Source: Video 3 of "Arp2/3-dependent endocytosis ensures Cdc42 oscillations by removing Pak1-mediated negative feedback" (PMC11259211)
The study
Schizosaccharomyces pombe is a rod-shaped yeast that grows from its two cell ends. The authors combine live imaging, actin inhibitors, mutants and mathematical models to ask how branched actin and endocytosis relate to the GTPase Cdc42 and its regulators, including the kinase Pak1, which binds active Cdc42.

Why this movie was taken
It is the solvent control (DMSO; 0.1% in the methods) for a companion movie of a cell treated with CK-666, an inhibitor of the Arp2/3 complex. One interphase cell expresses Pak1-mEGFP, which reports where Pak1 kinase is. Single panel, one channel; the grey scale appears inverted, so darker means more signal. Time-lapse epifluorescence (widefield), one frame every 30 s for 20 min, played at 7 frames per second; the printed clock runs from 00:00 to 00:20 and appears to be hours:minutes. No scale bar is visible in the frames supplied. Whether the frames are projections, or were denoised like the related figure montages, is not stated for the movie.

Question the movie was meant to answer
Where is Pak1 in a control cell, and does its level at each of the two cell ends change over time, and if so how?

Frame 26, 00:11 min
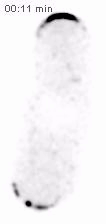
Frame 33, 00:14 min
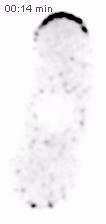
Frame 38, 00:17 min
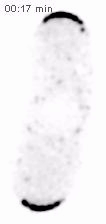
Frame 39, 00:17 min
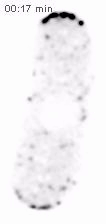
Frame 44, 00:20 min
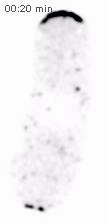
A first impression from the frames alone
The usually stronger end refills one step before each collapse of the weaker end. All three big collapses seem to follow the same order. At 00:13 (frame 29) the stronger end is reduced to beads while its rival holds a full cap. In frame 30 the stronger end refills and both are high, and in frame 31 the rival collapses to two spots. The stronger end is narrow in frame 37 and wide again in 38, and the rival collapses in 39. It is low in frames 40-41 and refilled in 42, and the notes place the rival's collapse in the next step. A simple trade predicts that loss at one end frees material for gain at the other. Here gain at the dominant end comes first, as if its recovery triggers the loss or the shared pool is briefly overdrawn. Three cases in one cell, with saturated caps, could be chance. The trigger is inference.

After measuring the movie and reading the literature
Cell end refilling overlaps its rival's collapse
In one control fission yeast cell, the usually stronger end regains the kinase Pak1 just before or while the other end loses it in three of three large losses, but the authors' own plot of this cell shows a clean lead in only one of the three.

The claim needs fast, unsaturated traces from many control cells, and those are not available here. The best substitute, the authors' plot of this same cell, shows a clean lead in only 1 of 3 events. The trigger is untested.

Pak1 binds active Cdc42 and marks the growing ends of fission yeast. The first reader saw the usually stronger top end refill one frame before the bottom end collapsed, three times.

In the movie this is there. With repeated frames removed and the clock masked, 3 of 3 of the largest bottom losses follow large top gains, at four thresholds. It is not a rule: the fourth large gain (frames 24-25) is followed by little loss, and the next two bottom losses follow top decreases. Top leading by one step gives r=-0.41; surrogates give p=0.007 for that lag, 0.07 once lag choice is allowed, and the first half alone is not significant.

The caps clip, so Fig. 4D is better evidence. It is this cell from minute 10 to 20 (r=0.90 and 0.96 at that offset only), quantified, by the general Methods, from sum projections. Event one: bottom already falling as top begins to rise. Event two: clean overlap, then bottom lost, though top falls too. Event three: small top lead, but the main top rise coincides with the first bottom loss. Against my reading, the one-step correlation survives in this trace (-0.57, p=0.007 single lag, 0.087 over lags).

Elsewhere, 0 of 3 other movies show it, but none is a Pak1 control. The one other Pak1 control trace, Fig. 7G, is ambiguous: its stronger end rose before 4 of the 5 largest falls of the weaker end (r=-0.41), but the reverse direction is also negative (-0.31). That leaves open a lead, or shared frame flicker.

The best reading is ordinary: two noisy, partly anticorrelated oscillators whose high phases overlap, sampled at 30 s when Pak1 exchanges with a half-life near 12 s. Shared-pool competition and rival-free loss are both known. Two leads remain, neither tested for significance: the cytoplasm is lower when total end signal is higher (r about -0.4), and event two overlaps where the paper's model inset has the old end mostly gone first.

The authors plotted these events without discussing their order in the passages I read. What is seen is one cell and three events; cause and generality are not shown.

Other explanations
1) True lead, dominant end's recovery draws down a shared pool or triggers loss (about 15%). For: total end signal peaks at f30 and f38 (95,448; 95,850) and cytoplasm varies inversely with the total (detrended r -0.43, -0.36, no significance test run); in Fig. 7G the stronger End 2 rose before 4 of the 5 largest End 1 falls, and End 2 leading by one step gives r=-0.41, its most negative lag. Against: in Fig. 7G the reverse direction is also negative (-0.31), and 2 of the 3 largest non-initial End 2 falls also follow End 1 rises, so no fixed direction; in event 2 the top falls with and after the bottom; event 3 has no overdraft peak (71,738). 2) Self-timed collapse by each end's own delayed feedback: part of the best reading, not separable with this cell; f38-40, where both ends fall in turn, fits it. 3) Frame-to-frame focus, illumination or denoising flicker as main cause (about 6%): shared flicker would make one-step lags negative in both directions, as in Fig. 7G, but V3 is one-directional (lag -1 is +0.15), collapses are one-ended and recur in Fig. 4D. 4) Saturation as sole cause (about 4%): it hides most of event 1's early bottom decrease (-1,293 of 48,287 in the movie, -13 of 129 plotted).

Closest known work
PMC11259211 (source, opened): same cell, trace, anticorrelation and delayed Pak1 feedback; the inter-end order is plotted but not discussed in what I read. PMC7464287 (opened, passages): model of symmetric and asymmetric anticorrelated tip oscillations with limiting GEF; models Cdc42 and GAPs and, in the passages read, no refill-before-collapse order. PMC4728132 (opened, passages): budding yeast clusters compete for a shared cytoplasmic pool and can also vanish with no rival; different organism, one-off resolution. Das et al. 2012 and Xu and Jilkine 2018 are cited by the source, not found in my searches and not opened. Left as new: only the order of three events in one cell, mostly ambiguous.

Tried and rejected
First top region cut off the cap as the cell grew upward; replaced by a clock-masked one. One script printed nothing and was rerun. Thresholds do not alter the movie order. Reverse order in the movie: a bottom rise precedes the top fall at f28-29 (+19,477, then -15,996), but f25-26 and f39-40 do not fit. My first draft said Fig. 7G had no such order; rechecking a check, it is ambiguous and is now reported so. Tests not possible or not run: faster unsaturated imaging of many control cells; Data S1; surrogate test for Fig. 7G and for the cytoplasm dip.

